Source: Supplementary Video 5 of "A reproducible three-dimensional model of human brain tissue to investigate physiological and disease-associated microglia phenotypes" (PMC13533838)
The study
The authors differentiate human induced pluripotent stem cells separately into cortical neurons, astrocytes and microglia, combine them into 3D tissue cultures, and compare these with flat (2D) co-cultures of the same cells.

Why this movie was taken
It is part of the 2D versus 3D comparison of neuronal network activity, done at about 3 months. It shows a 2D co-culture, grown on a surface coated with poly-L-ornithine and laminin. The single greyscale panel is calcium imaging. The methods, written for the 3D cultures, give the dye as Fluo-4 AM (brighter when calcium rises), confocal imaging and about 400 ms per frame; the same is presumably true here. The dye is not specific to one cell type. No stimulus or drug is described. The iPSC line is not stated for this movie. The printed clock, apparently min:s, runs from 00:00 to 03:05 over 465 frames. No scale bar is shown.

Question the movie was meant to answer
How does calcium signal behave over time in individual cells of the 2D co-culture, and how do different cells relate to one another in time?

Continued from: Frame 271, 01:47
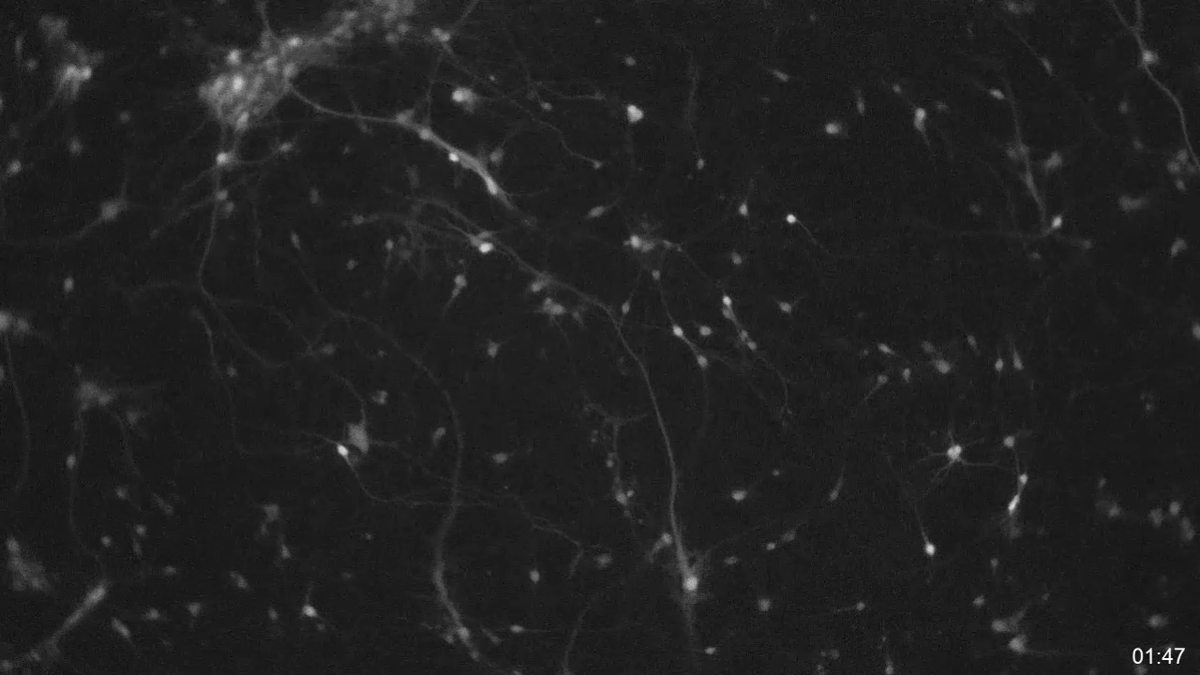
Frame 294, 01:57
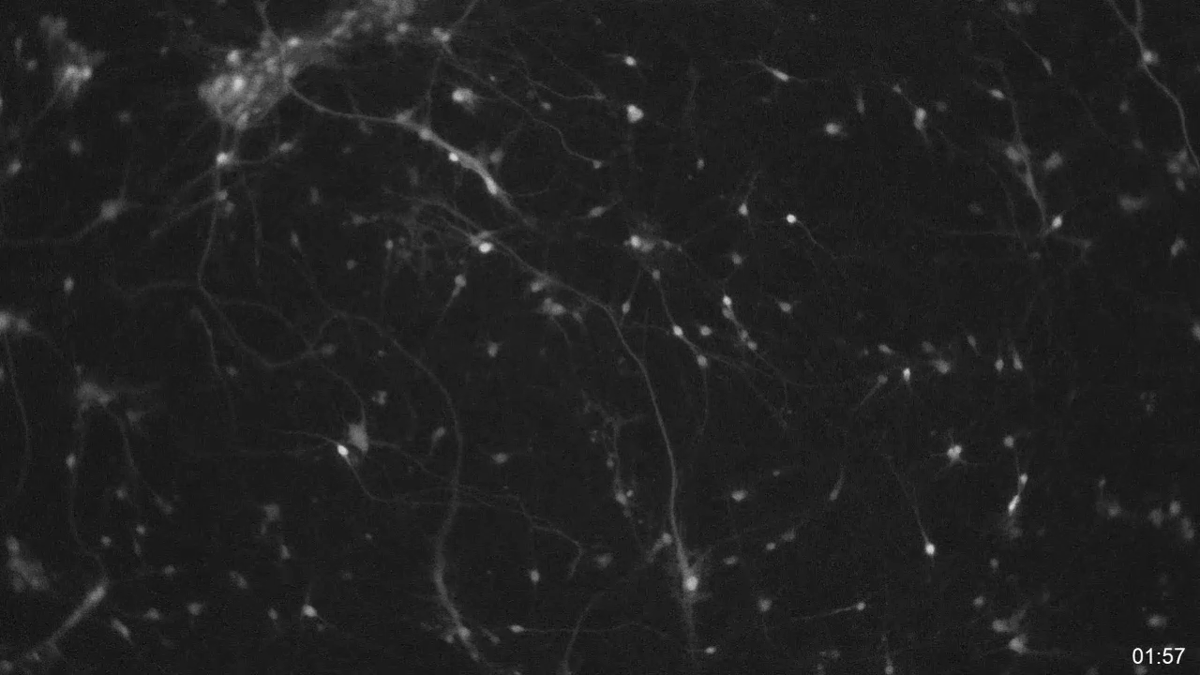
The second responder is already clearing its calcium, and several more cells start events of their own. The stellate cell's radial branches fall by half in about five seconds, while its soma has lost only about a quarter of its rise by 01:57. The first responder cleared in the same order, as expected when thin branches empty faster than the soma in any cell type.

In the nearby loose row, one small soma more than doubles gradually from about 01:48 to 01:57. A single spike would peak almost at once, so this is probably slow store release or calcium building up during repeated firing. Two other cells rise in a few seconds: a small cell between the pair and the aggregate from about 01:51, and an elongated cell with its process from about 01:54, each to more than twice its starting signal. In the last second, a soma on a thick process at the far side of the field begins to rise too.

The soma on the aggregate's upper edge, which started at 01:47, this time climbs in little more than a second, against about ten in its earlier events, so one cell can switch from slow to burst-like kinetics. Activity is becoming more frequent, but starts are spread over the whole ten seconds and most somata stay level, so synchronous network firing is not evident.

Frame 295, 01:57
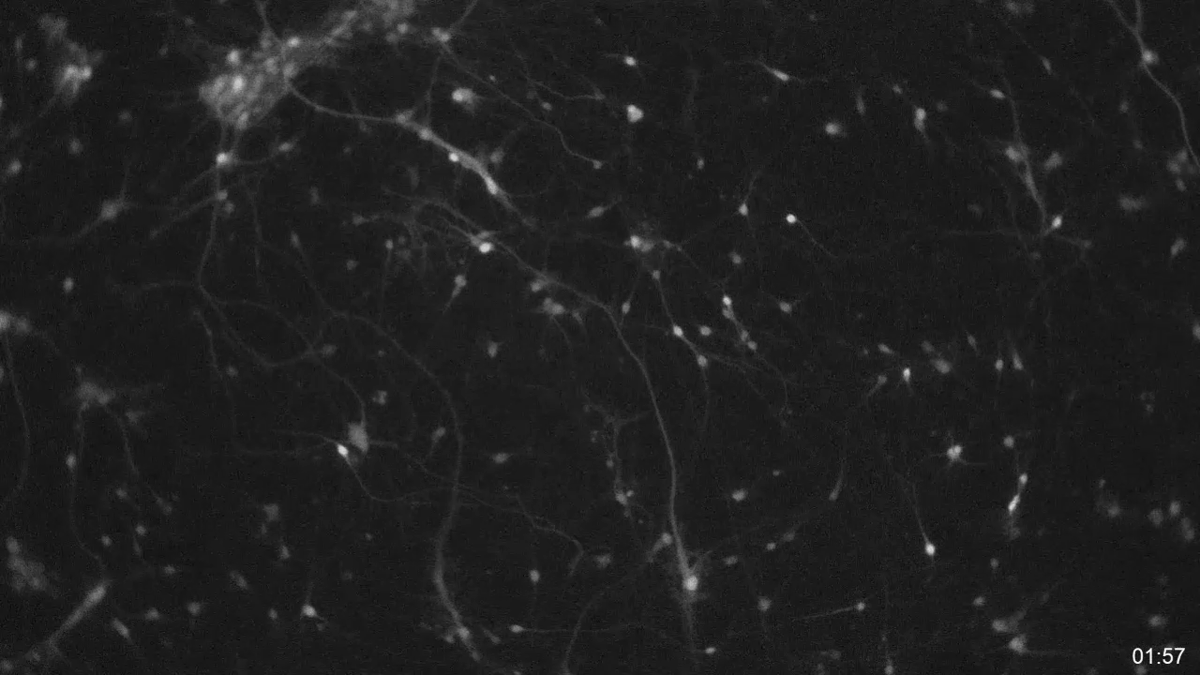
One soma on the far side of the field, lying against a thick process, is caught in the steep part of a calcium rise: it gains about a quarter in this single step of roughly 0.4 seconds, having been at rest about a second and a half before. The process beside it brightens far less, so the event belongs to this cell. An onset this quick favours a burst of spikes, although abrupt store release is possible.

The stellate responder stays above its earlier resting level with only faint remnants of its radial branches, and the small soma that brightened in the nearby row neither climbs visibly nor falls. Steady signals over one frame fit slow clearance, although the interval is too short to measure a decay. The stellate cell's centre shows two touching bright lobes, which could be two cells in contact or one irregular soma, so it is not certain that a single cell made its event.

Thin neurites elsewhere sharpen or blur without matching changes in their somata, again probably from compression. Other somata do not join the rising one, so this is another single-cell event.

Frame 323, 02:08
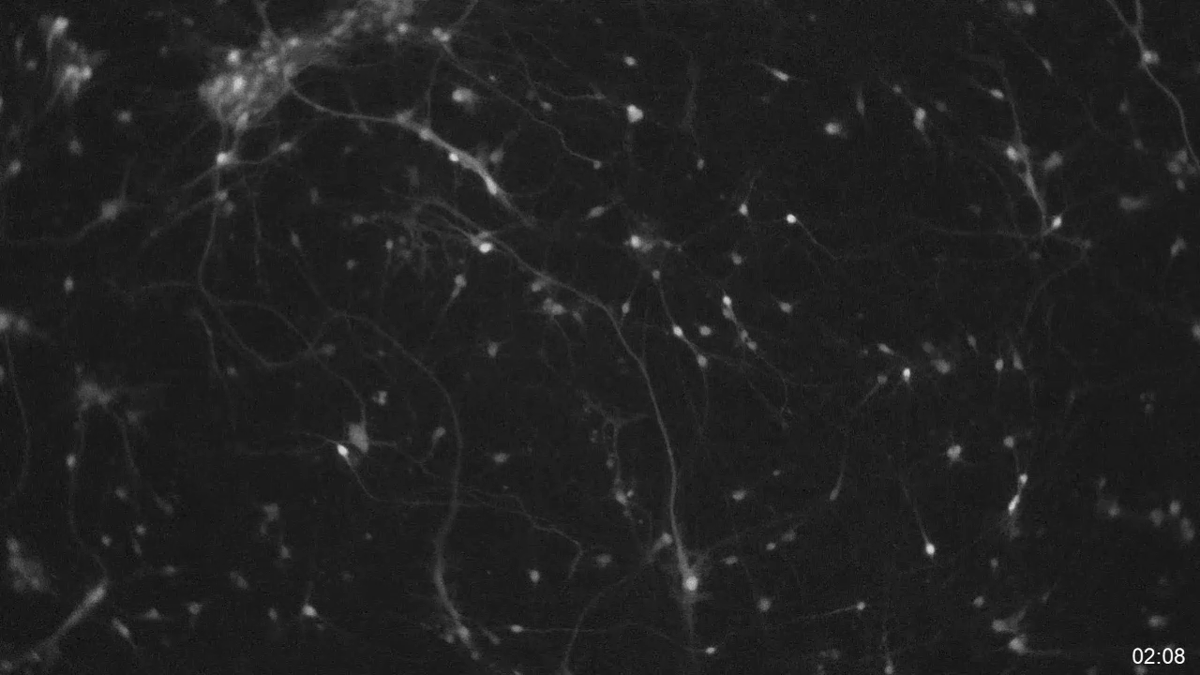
The stellate responder is still clearing at 02:08: its radial branches are essentially gone, but its soma remains about 40% of the rise above its original rest. Its half-clearance takes about 17 seconds, faster than the first responder's 25. The small soma in the nearby row stays bright and is still edging upward, so its rise has taken some 20 seconds, the slow class that best fits store release.

The small cell between this group and the aggregate and the elongated cell are falling after sharp events that more than doubled their signal. The soma on the far thick process climbs to about four times its rest by 02:05 and begins a slow decline.

A different soma, in the loose clump beyond the aggregate, jumps to about three times its resting signal within about two seconds near 02:02, together with its process, and is already declining; a small cell between the clump and the aggregate doubles more slowly from about the same time. These two lie on the same flank and could share a signal, but somata between and around them stay level.

Fast rises are now common, yet each is separate in place or time. Individual cells are therefore probably taking turns through their own firing or release, with no sign of a travelling relay or network-wide synchrony.

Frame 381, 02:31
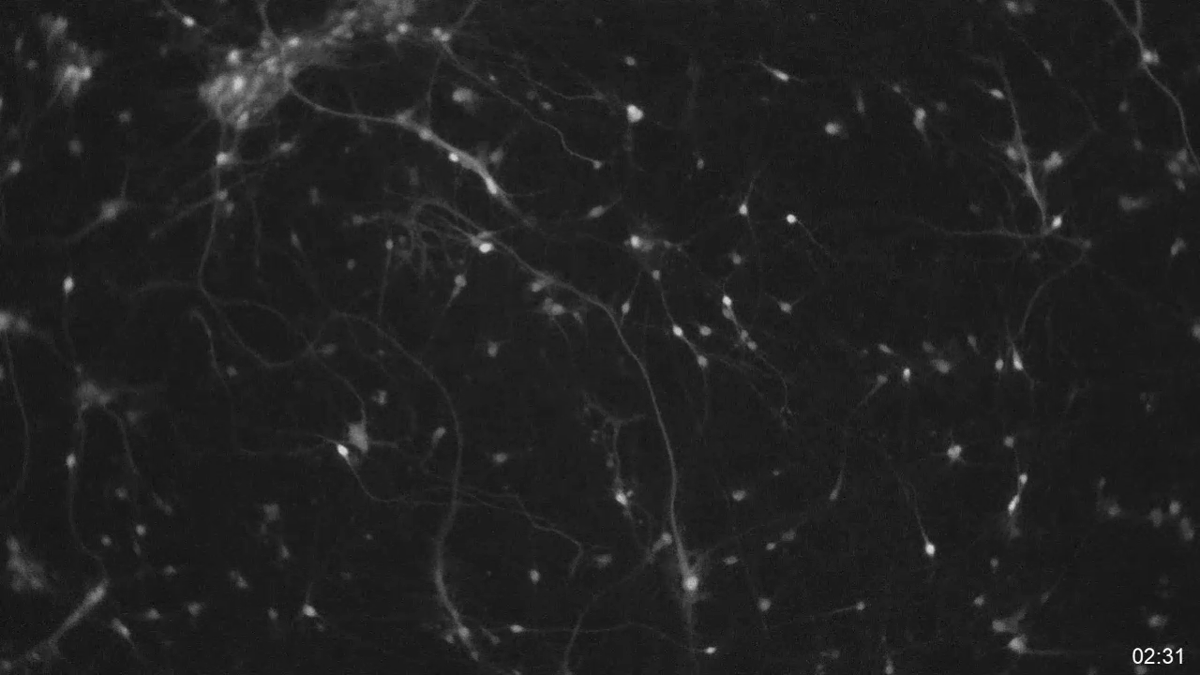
The stellate responder fires again, so this cell raises calcium repeatedly. Near 02:11 soma and radial crown start together; the branches halve in about five seconds and the soma in about 14. By 02:31 the soma is still well above its level before this event. The onsets are about 26 seconds apart and the second starts before the first has cleared, so calcium accumulates. A neuron bursting at intervals fits the near-simultaneous onset; store release in a glial cell is less likely but open, and two events do not prove a rhythm.

A slender cell at the end of the nearby row starts a larger event near 02:26. Its processes reach maximum within a frame or two and its soma more than doubles by about 02:28, then declines by 02:31 while its close companion stays nearly level, which argues against relay by contact.

Other cells switch on abruptly: a small cell on the flank beyond the aggregate near 02:12 and again near 02:23, a soma on a thin process near the aggregate's margin near 02:11, which then stays high, and one at the foot of the beaded row near 02:15. The soma in the clump has largely cleared. Several of these starts fall within a few seconds, but they belong to scattered cells and most somata do not join, so this is not a network burst.

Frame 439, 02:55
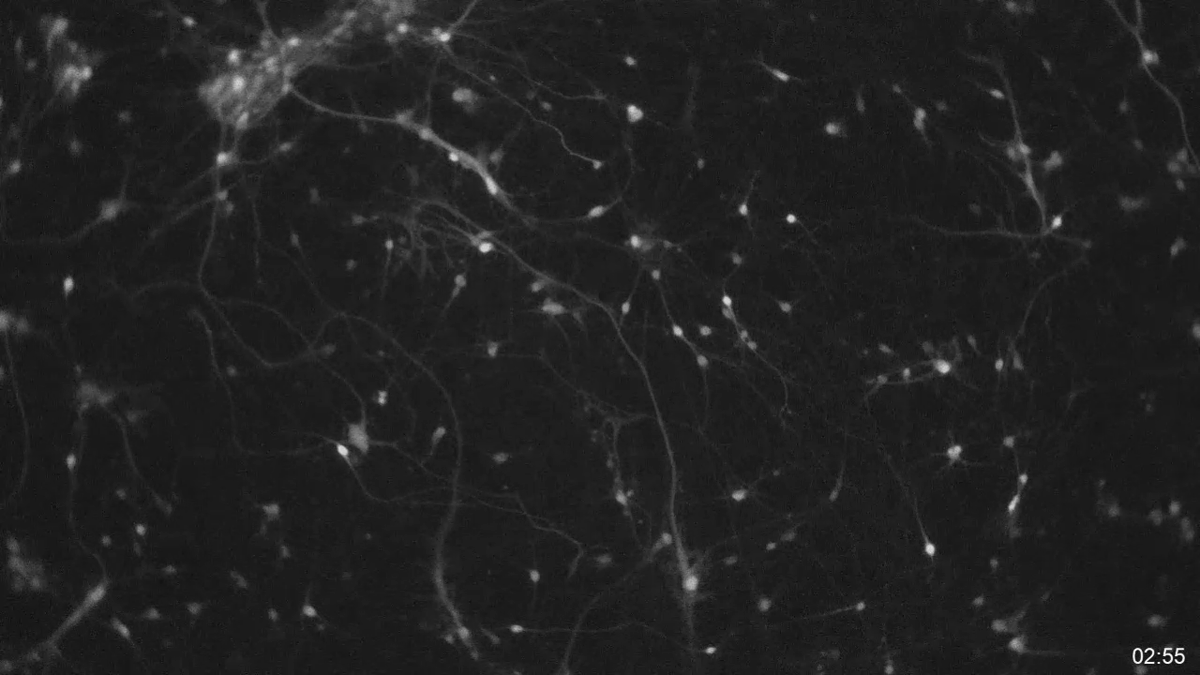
The first responder fires again, near 02:37, about 105 seconds after its first onset. Soma and branches again start within one frame and the branches lead to half-rise by about a second. This time nothing clears: the branches, which had mostly faded within 15 seconds of the first onset, hold their full level to 02:55, and the soma stays bright, though it is close to the display ceiling. Calcium must therefore still be entering or being released, as in sustained depolarisation or prolonged firing, or removal is failing.

The nearby stellate cell had relit about two seconds earlier, near 02:35. This third event is about as large as its second and comes 24 seconds after it, so the intervals of 26 and 24 seconds hint at an intrinsic rhythm. The slender cell falls to half by about 02:36. The three neighbours were active within about 12 seconds, so local signalling is possible, but the stellate cell's earlier events did not recruit the first responder.

Near 02:46 an elongated cell beside the aggregate doubles in about two seconds with its long curved process. Within the aggregate one soma rises sharply near 02:36, another near 02:40 and one along its tail near 02:52, so the aggregate holds active cells, but they are out of step and no network burst appears.

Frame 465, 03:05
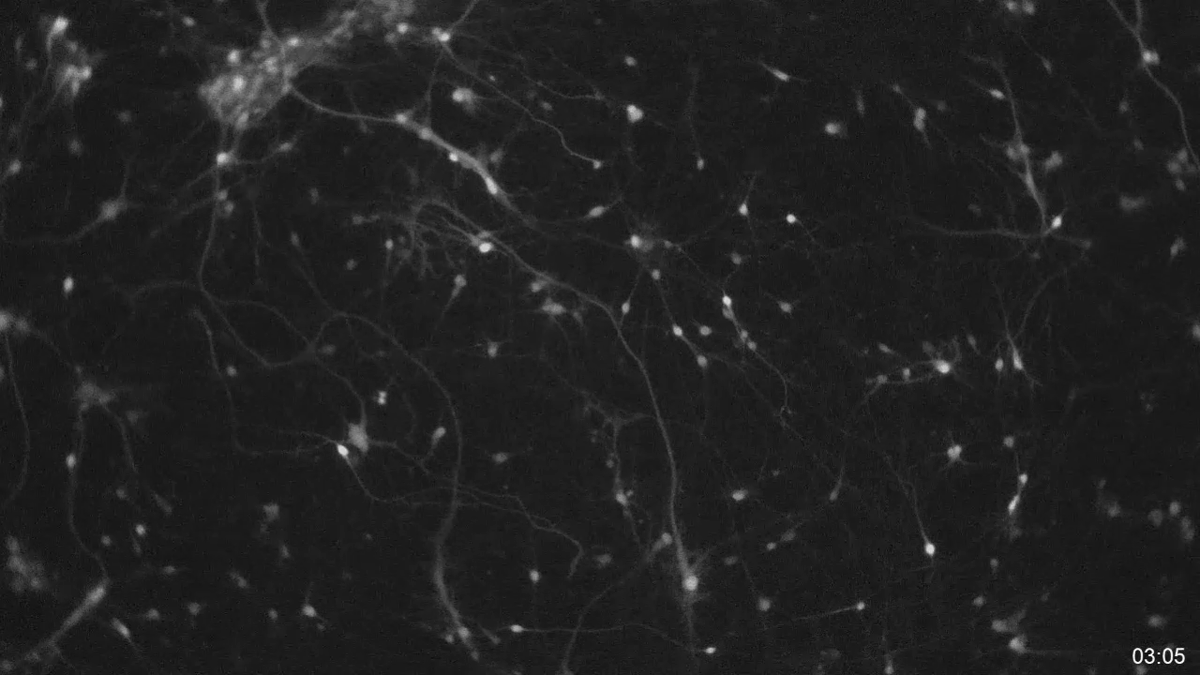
The slender cell at the end of the loose row fires again near 03:03, becoming another repeat responder. Its soma roughly doubles within about a second with several thin processes while its close companion stays level. As before, so quick a rise favours a neuronal burst; the recording ends before the decay can help. Its onsets lie about 38 seconds apart.

The first responder's soma and branches show no measurable decline, about 28 seconds after onset, so whatever holds its calcium up continues. The stellate cell only decays: at least 29 seconds have passed since its third onset, longer than its earlier gaps of about 25, so its rhythm is loose at best.

Several other cells start events in these last ten seconds. The soma in the clump beyond the aggregate rises again to about three times its level, about 52 seconds after its first event; the large soma beside the aggregate makes a second slow climb; and a soma on the process leading from the aggregate to the elongated cell jumps by about half near 03:00. Many cells have now repeated, at intervals that differ from cell to cell.

Somata within the aggregate have also acted singly while its overall signal crept upward. Over three minutes, scattered cells were active but no network-wide burst was visible; weak synaptic coupling is one probable reason.

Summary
In this flat co-culture, neurons can raise calcium through spike-driven channels, while astrocytes and microglia mostly release it from internal stores; Fluo-4, presumably the dye, reports all three. Scattered cells were active from the first seconds: about ten somata rose slowly by 00:23. The first large, fast event came near 00:53, in a cell across the field from the aggregate, and half-cleared in about 25 seconds. A nearby stellate cell, possibly two touching cells, fired near 01:45, 02:11 and 02:35; a slender neighbour near 02:26 and 03:03; and the first responder again near 02:37, this time staying high to the end. In these cells soma and branches started within a frame or two, which favours neuronal bursts over slow store release, although the long decays keep glia possible. Other cells rose over 10–20 seconds, which fits glial release better. Some shifted upward and stayed high; one soma below the aggregate climbed in steps from about 00:30 to 01:45. Somata within the aggregate also acted singly while its overall signal crept up. No network-wide burst or travelling wave appeared.

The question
The movie answers this well for timing and poorly for cell type. About 55 of roughly 300 bright sites, some of them neurites, made at least one clear rise, and about half of those made more than one. Rises numbered about 6–11 per 20 seconds until 01:40 and 16–20 afterwards. The most that began in any two seconds was five, no more than when each cell's events are randomly shifted, and the average correlation between sites was close to zero. The same correlation measure gives about 0.6 in the paper's companion 3D recording, where several bursts sweep the whole field, so such bursts would have been detected here. Neighbours such as the stellate cell and first responder sometimes overlapped (02:26–02:37), but their other events did not. Single spikes, weak coupling between particular pairs and cell identity remain unresolved.

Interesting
First, cells repeated at different intervals: 26 and 24 seconds in the stellate cell, 38 in the slender cell, 105 in the first responder, and about 10 in a small cell beyond the aggregate. Separate intrinsic pacemakers could explain this; confidence is low, since the stellate cell missed its next turn. Fluo-4 itself has been linked to spikes of tens of seconds in suprachiasmatic neurons (PMC2835761), so the dye could shape or even cause some events. Tetrodotoxin, then SERCA or IP3-receptor block, and a repeat with a genetically encoded reporter would separate these.

Second, the first responder cleared normally after its first event but not its second, in branches as well as soma. Sustained depolarisation or failing calcium removal could do this. Confidence is high that it stayed up, low for the cause. Longer recording with patch-clamp and post-hoc GFAP, MAP2 and IBA1 staining would test it.

Third, activity became more frequent and neurites clearer after about 01:40. Some faint spots broadened as they dimmed, so slow focus drift contributes to the clearer neurites, but it cannot produce rises that last seconds and reverse. Illumination could be raising excitability; confidence is low. Recordings at varied laser power with a calcium-insensitive dye would distinguish these.

